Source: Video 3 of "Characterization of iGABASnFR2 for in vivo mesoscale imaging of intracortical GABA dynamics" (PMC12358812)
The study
The authors express the fluorescent extracellular GABA sensor iGABASnFR2 in C57BL/6 mice by systemic viral injection, image the dorsal cortex by wide-field microscopy through a bilateral window over the skull, and characterize the signal across sensory stimuli, brain states and a GABA reuptake blocker.

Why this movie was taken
It belongs to the sensory mapping series in head-fixed mice under 1% isoflurane. The stimulus is a single 300-ms piezoelectric tap to one forelimb; responses in this series are averages of 40 trials. The single panel shows both hemispheres from above: anterior is up, the L arrow marks lateral, and the white circle marks bregma. Black areas are masked. Colour shows the sensor signal, presumably hemodynamics-corrected ΔF/F, from -0.04 (black/blue) to 0.15 (red/white). The printed clock runs from 0.00 to 7.97 s, about 40 frames per second. Scale bar 2 mm. Stimulus time on this clock and the side stimulated are not stated; preprocessing used a 2-s pre-stimulus baseline.

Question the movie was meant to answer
Does the cortical GABA signal change around a forelimb tap, and if so when, where and in which hemisphere?

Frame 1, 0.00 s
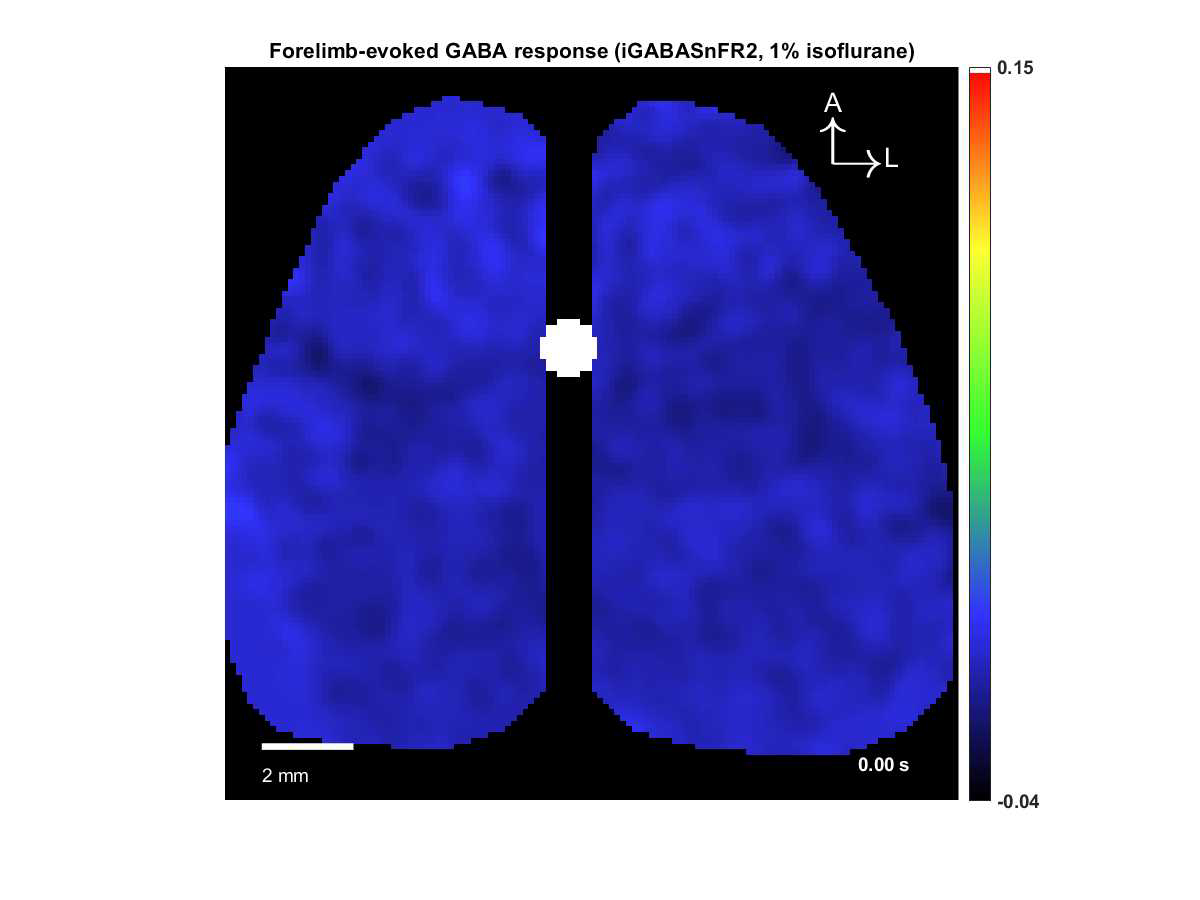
The dorsal cortex of both hemispheres is at rest, with extracellular GABA close to its baseline. Inhibitory interneurons, among them parvalbumin, somatostatin and layer 1 cells, release GABA onto pyramidal neurons and onto each other. Transporters, mainly GAT-1 on axon terminals and GAT-3 on astrocytes, then clear it. iGABASnFR2 sits on the outer face of cell membranes and brightens when it binds GABA, so each pixel pools the balance of release, spillover and uptake over many cells, probably weighted toward superficial layers.

A forelimb tap should send a volley through the dorsal column nuclei and thalamus to the opposite forelimb somatosensory cortex, lateral to bregma. From other work, thalamic axons there excite parvalbumin interneurons strongly, giving feedforward inhibition within milliseconds of excitation. Callosal and sensorimotor connections could carry activity to motor cortex or the other hemisphere. Isoflurane potentiates GABA-A receptors and dampens cortical activity, which may alter the response's size and spread.

In this frame no forelimb territory stands out in either hemisphere. The sensor signal stays near zero with only faint mottling, which probably reflects residual spontaneous fluctuation, vessels and noise left after averaging. This fits a pre-stimulus state, though tap time is not marked.

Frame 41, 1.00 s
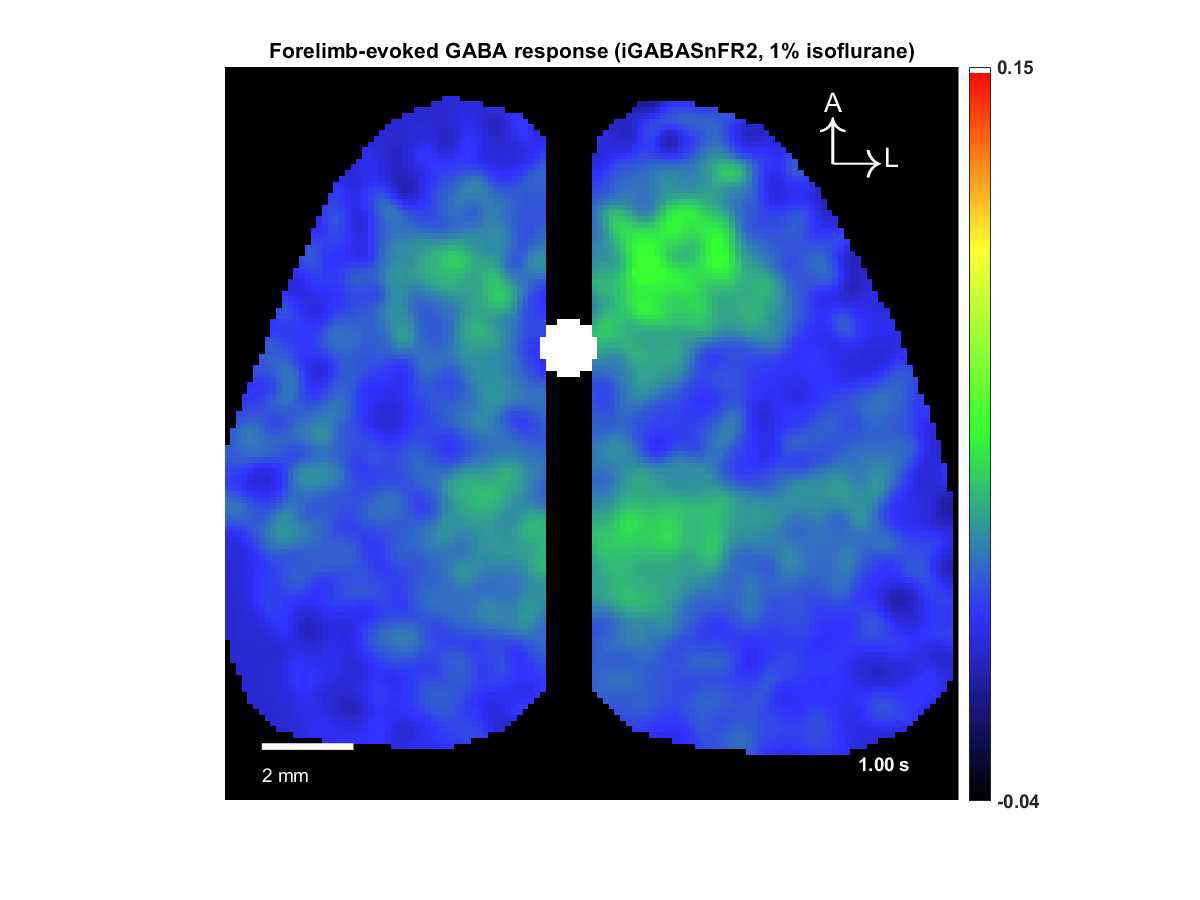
Extracellular GABA has risen across both hemispheres at nearly the same time, so interneurons in widely separated areas are probably releasing it together faster than GAT-1 and GAT-3 can clear it. The preceding second is not quiet: around 0.3 s left central and parietal cortex dips to the -0.04 scale floor in places, with a smaller low behind bregma on the right, and right frontal cortex warms to about 0.03 at 0.45-0.6 s. From about 0.85 s the signal climbs everywhere, and by 1.00 s it reaches roughly 0.05-0.06 in two medial territories. One lies anterolateral to bregma, over probable motor cortex, and the other is posteromedial, over probable retrosplenial and medial parietal cortex. Both are stronger in the right hemisphere, with weaker counterparts in the left.

This is not a forelimb map: probable forelimb somatosensory cortex lies near the lateral edge of the frontal territory rather than at its peak. No stimulus mark has appeared, so a synchronized isoflurane up-state surviving averaging is the likelier reading. Incompletely corrected blood signal remains possible, though the abrupt rise makes a slow hemodynamic origin less likely.

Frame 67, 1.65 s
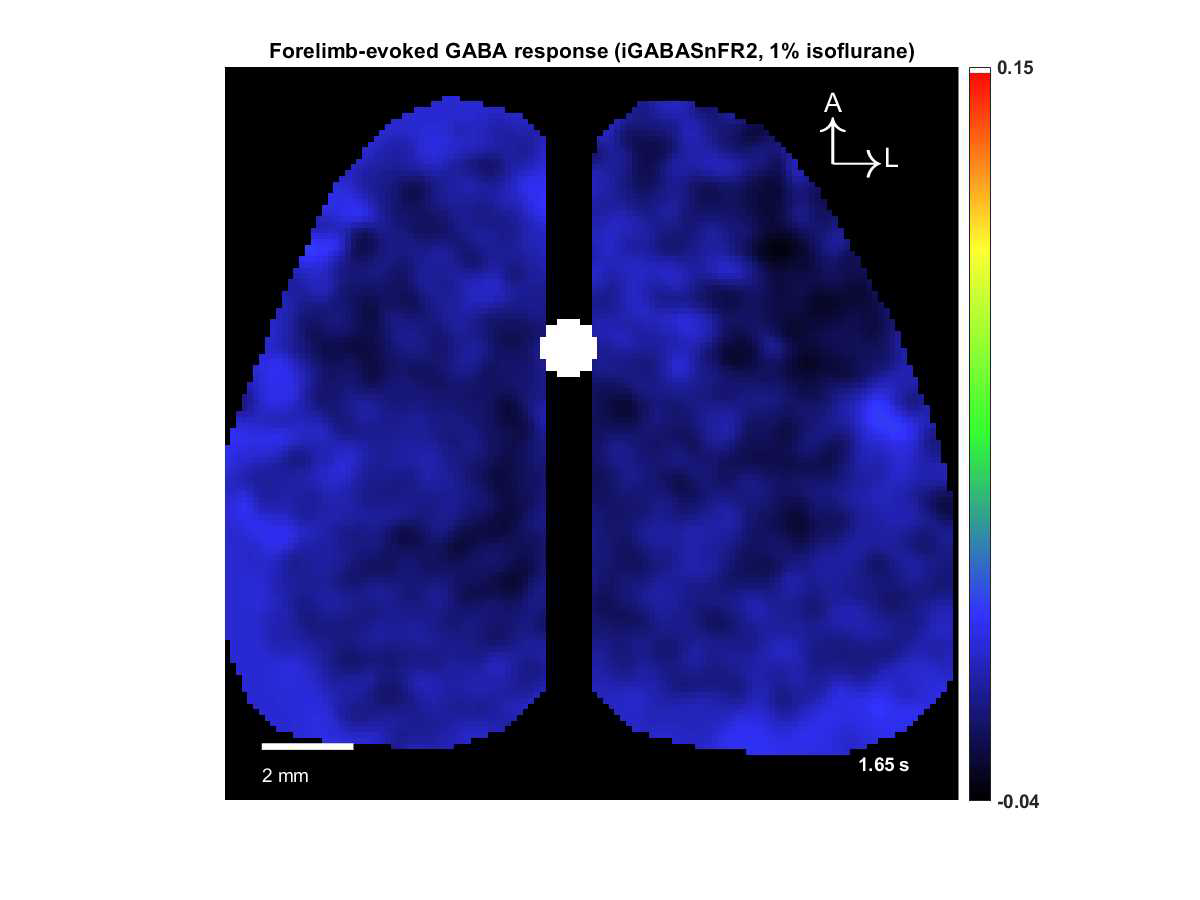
Extracellular GABA falls back from the bilateral rise in steps and then dips below baseline, probably because interneuron release wanes while GAT-1 and GAT-3 keep clearing transmitter. The right frontal territory drops to roughly 0.04 by 1.10 s and has lost its distinct focus by 1.43 s. Posteromedial and central cortex falls to near 0.01 by 1.10-1.15 s, then rises again on both sides to about 0.03 at 1.25-1.30 s, as if the networks entered a second, weaker active phase. Left lateral cortex gains GABA in that phase and stays at about 0.02-0.03 until 1.55 s, after the right hemisphere has gone quiet.

By 1.65 s both hemispheres sit near -0.01 to -0.02, with the lateral and posterior edges closer to zero. This last fall takes only about 0.1 s and is nearly global, so it may reflect a shared pause in firing under isoflurane, though a whole-field correction residual could look the same.

No forelimb map has formed and no stimulus mark has appeared, so the sequence is probably spontaneous synchronized activity.

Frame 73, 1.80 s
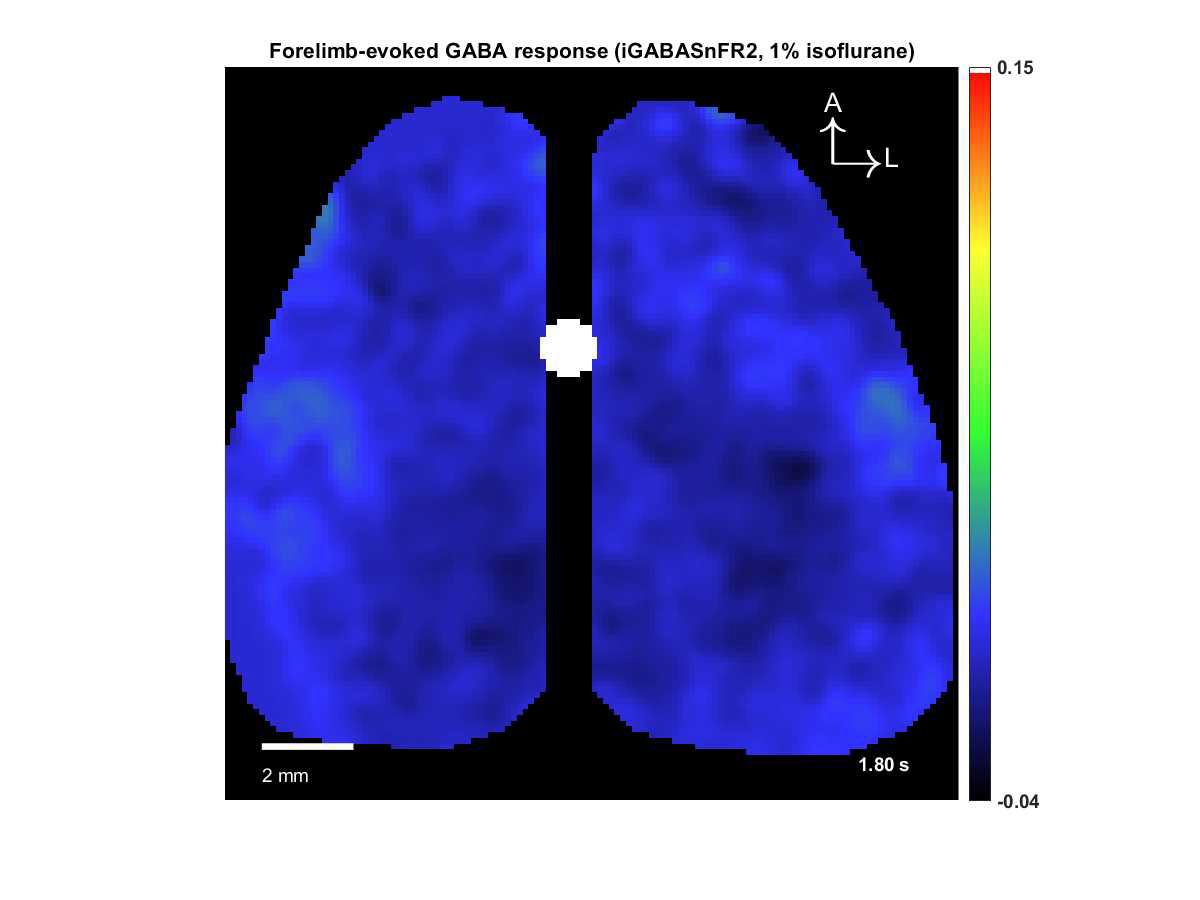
Extracellular GABA is recovering from the shared dip, probably because interneurons resume release faster than GAT-1 and GAT-3 clear it. The dip deepens slightly until about 1.70 s. From 1.73 s the sensor signal climbs in both hemispheres, bringing most of the cortex back to roughly -0.01 to 0.01 by 1.80 s. Such a quick reversal fits a short network pause under isoflurane better than a slow blood-volume change, though a whole-field correction residual is still possible.

Lateral cortex leads the recovery on both sides. Paired patches just posterior to bregma level, in probable barrel or secondary somatosensory cortex, reach only about 0.02; the right one was already relatively high during the dip. Their near symmetry suggests spontaneous activity coordinated by callosal or thalamic connections.

A weaker rise to about 0.01 also appears in right cortex at bregma level, near probable forelimb somatosensory cortex. It is too faint to call evoked, and no stimulus has been marked.

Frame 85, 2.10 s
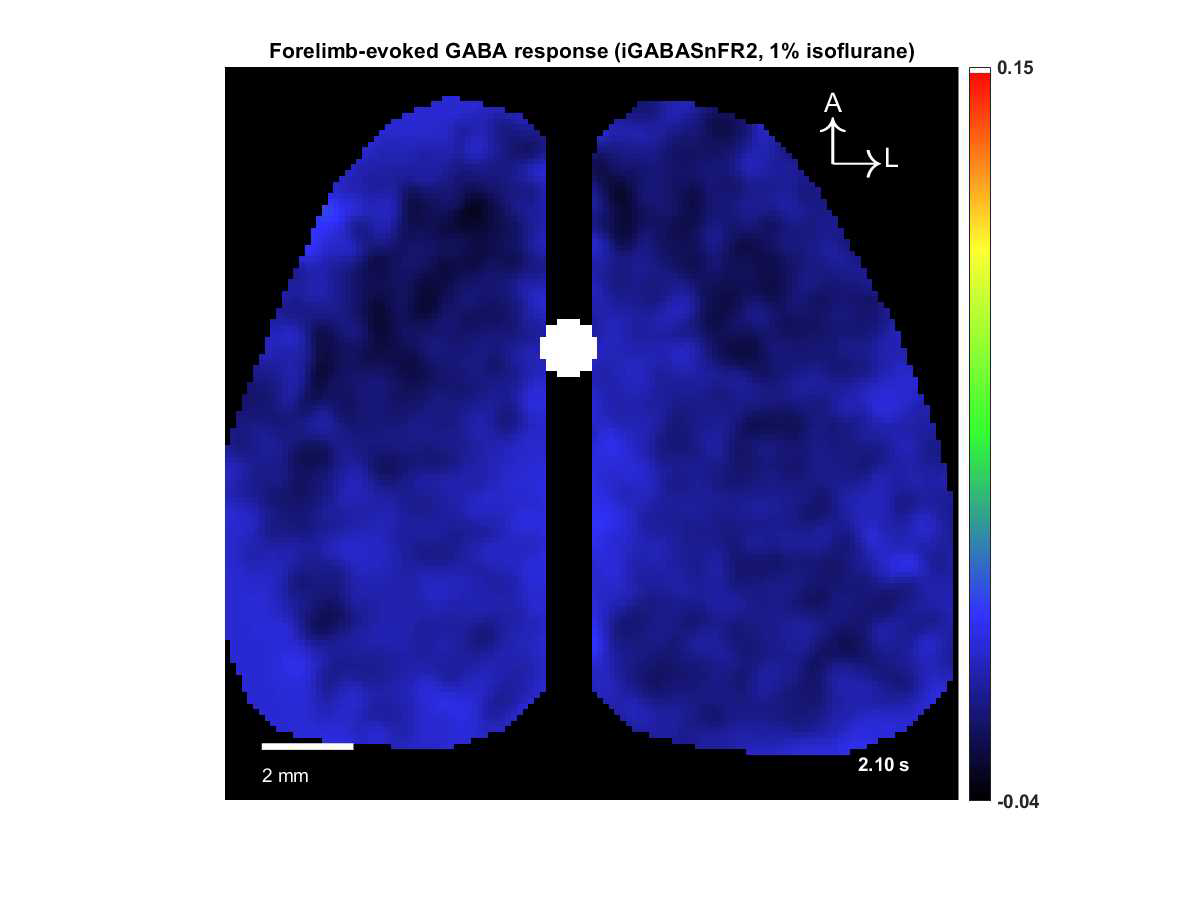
A weak wave of extracellular GABA passes through both hemispheres and collapses, probably because local circuits recruit their interneurons in sequence before a shared lull. After the lateral patches, right frontal cortex rises by 1.85 s and left by 1.90 s, in probable motor areas. The right focus shifts toward the midline beside bregma, reaching about 0.03 at 1.95-2.00 s. Paired strips in probable retrosplenial cortex appear at 2.00 s and outlast the frontal signal at 2.05 s.

The trough follows a similar course: right frontolateral cortex falls while medial cortex is still high. By 2.10 s frontal areas reach about -0.02 to -0.03, with midline and posterior edges less negative. This staggered order resembles slow waves in anaesthetized cortex and argues against a purely whole-field artifact.

The faint rise near right forelimb cortex fades as the wave passes, so it was probably part of it; no focal response has appeared.

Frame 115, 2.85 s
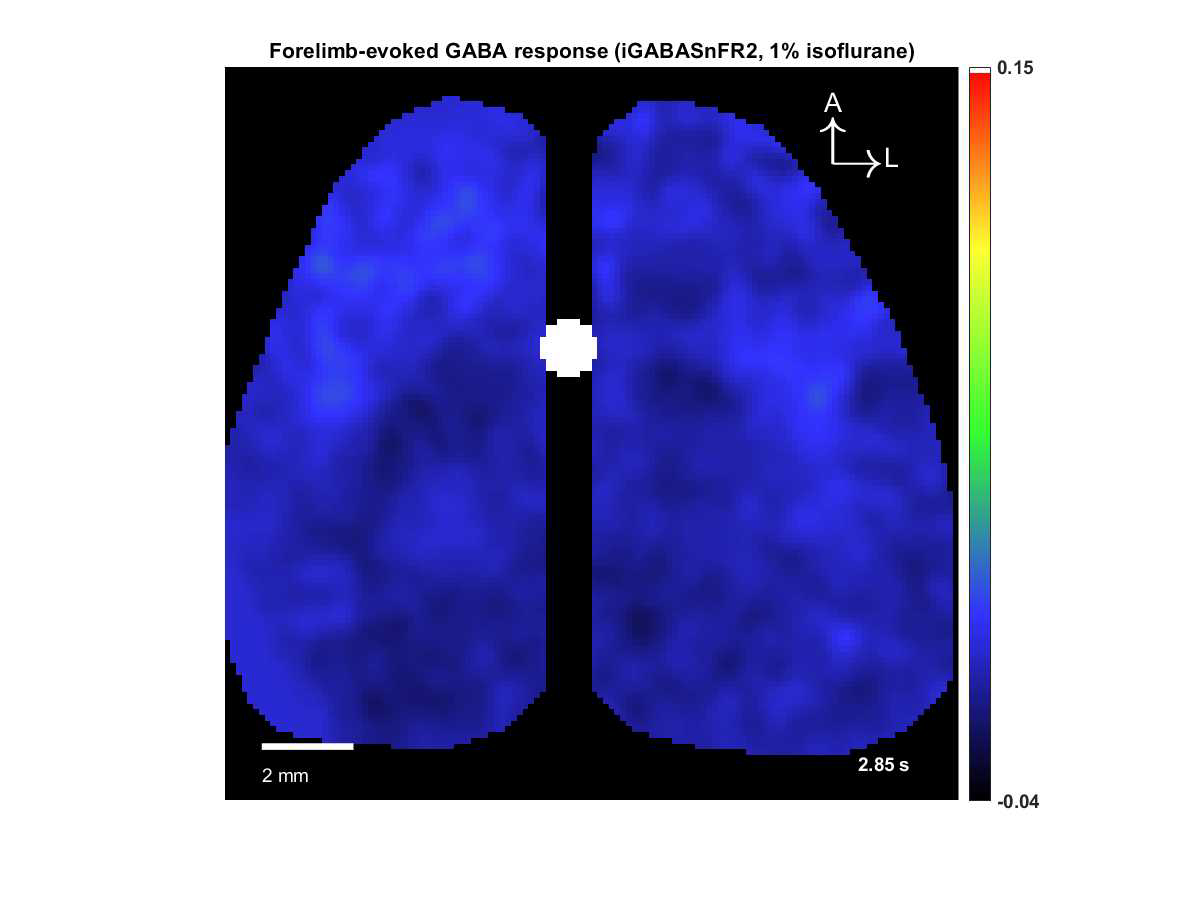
Extracellular GABA stays low and then recovers in separate, short-lived episodes, probably because local networks under isoflurane leave their quiet state at different times and recruit interneurons as they do. The left frontolateral trough reaches the -0.04 floor in places by 2.15 s but is largely gone by 2.48 s, while right central and parietal cortex remains low. Both frontal poles, probably secondary motor cortex, then rise together to about 0.02 at 2.60 s and fade by 2.73 s, as posterior cortex on both sides sinks again to about -0.02. By 2.85 s GABA is up to about 0.015 in left frontal cortex and in lateral patches near bregma level on both sides.

Those patches lie close to probable forelimb or anterior barrel cortex, but they are paired and no stronger than earlier fluctuations. With no stimulus marked, spontaneous coordination is likelier than a tap response.

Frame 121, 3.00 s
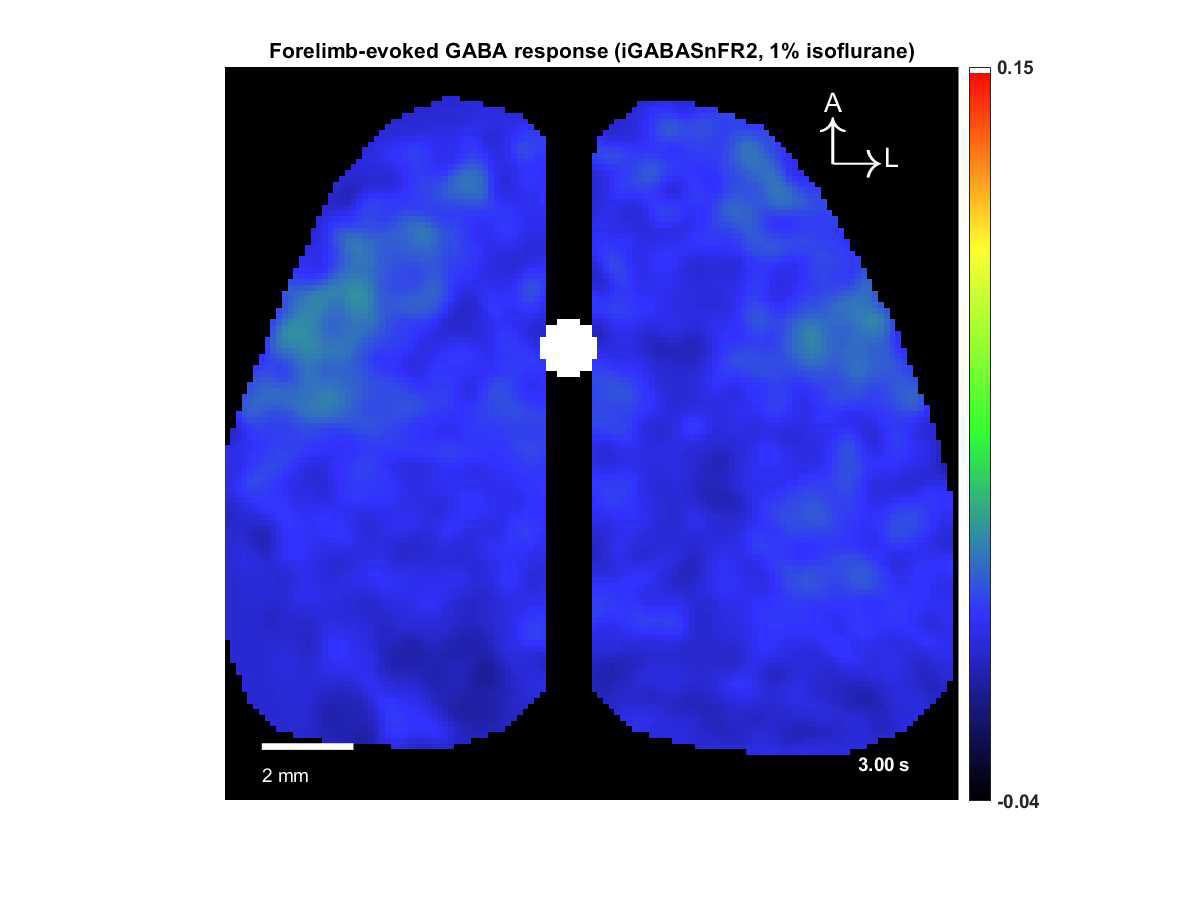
Interneurons in lateral cortex of both hemispheres are probably already releasing more GABA when the tap arrives. A brief stimulus label at 2.98 s places the tap near this moment, so the earlier fluctuations came before it.

The left lateral territory, near probable forelimb and barrel cortex, brightens from 2.88 s and reaches about 0.03 by 2.95 s, before the label. A weaker partner near the right lateral edge at bregma level follows from about 2.90 s, while midline and posterior cortex recover toward zero. The whole cortex has been climbing since about 2.78 s, which suggests a spontaneous isoflurane up-state. Almost nothing in this record changes faster than about 5 Hz, so an abrupt evoked onset would look smeared by some tens of milliseconds, but not by the 0.1-0.2 s seen here.

By 3.00 s both lateral patches are slightly broader, without a jump. Thalamic volleys may only just be reaching cortex, and sensor binding adds delay, with a rise time near 43 ms in cultured neurons (PMC12999171), so any tap response must be judged as an increase above this raised, uneven background.

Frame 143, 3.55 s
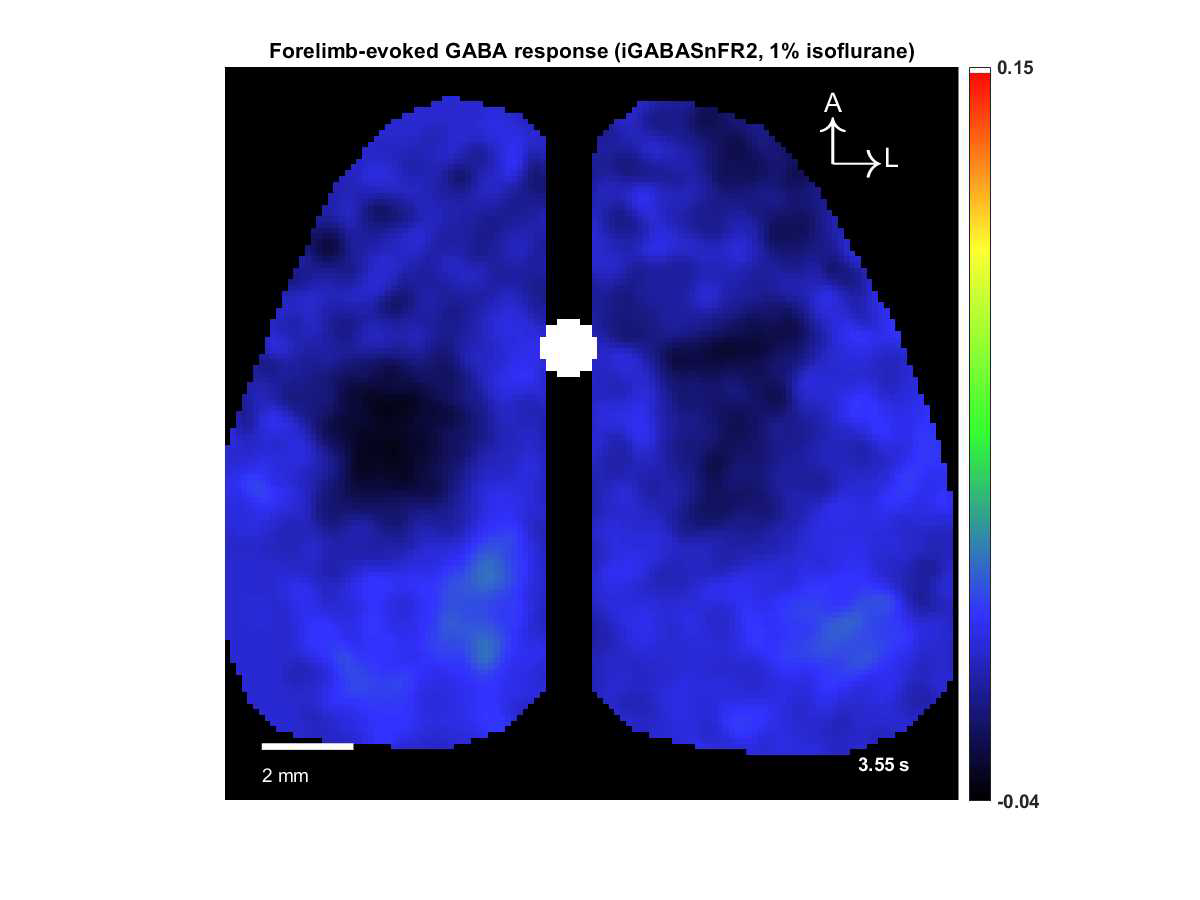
The tap drives a clear rise in extracellular GABA, strongest in right probable forelimb somatosensory cortex, so the left forelimb was probably the one tapped. A focus lateral to bregma separates from the background at 3.02 s, reaches about 0.06 by 3.05 s and 0.10 by 3.10 s, as expected if thalamic volleys recruit local interneurons. It peaks near 0.11-0.12 at about 3.15 s and extends posteriorly, where the rise lags by roughly 40 ms. The pre-tap lateral patch on the left meanwhile sinks to zero.

A weaker left territory appears at 3.08-3.10 s and reaches about 0.07 by 3.20 s. It lies well behind the mirror image of the right focus, which reaches only 0.025, and close to where hindlimb taps drive this hemisphere in the same series. Simple mirror-image callosal relay therefore fits poorly; vibration of other body parts could contribute. In rats, ipsilateral forepaw input also evokes smaller, later responses with one focus displaced posteriorly (PMC3400596). A small right posterolateral patch may be secondary somatosensory or auditory cortex.

GABA stays high until about 3.28 s, near the expected end of the 300-ms tap, then clears by 3.45 s, earlier on the left. By 3.55 s both territories undershoot, the left to about -0.035. Reduced release with continued uptake could do this, but undercorrected blood absorption could too; a narrow dark band on the right looks vessel-like.

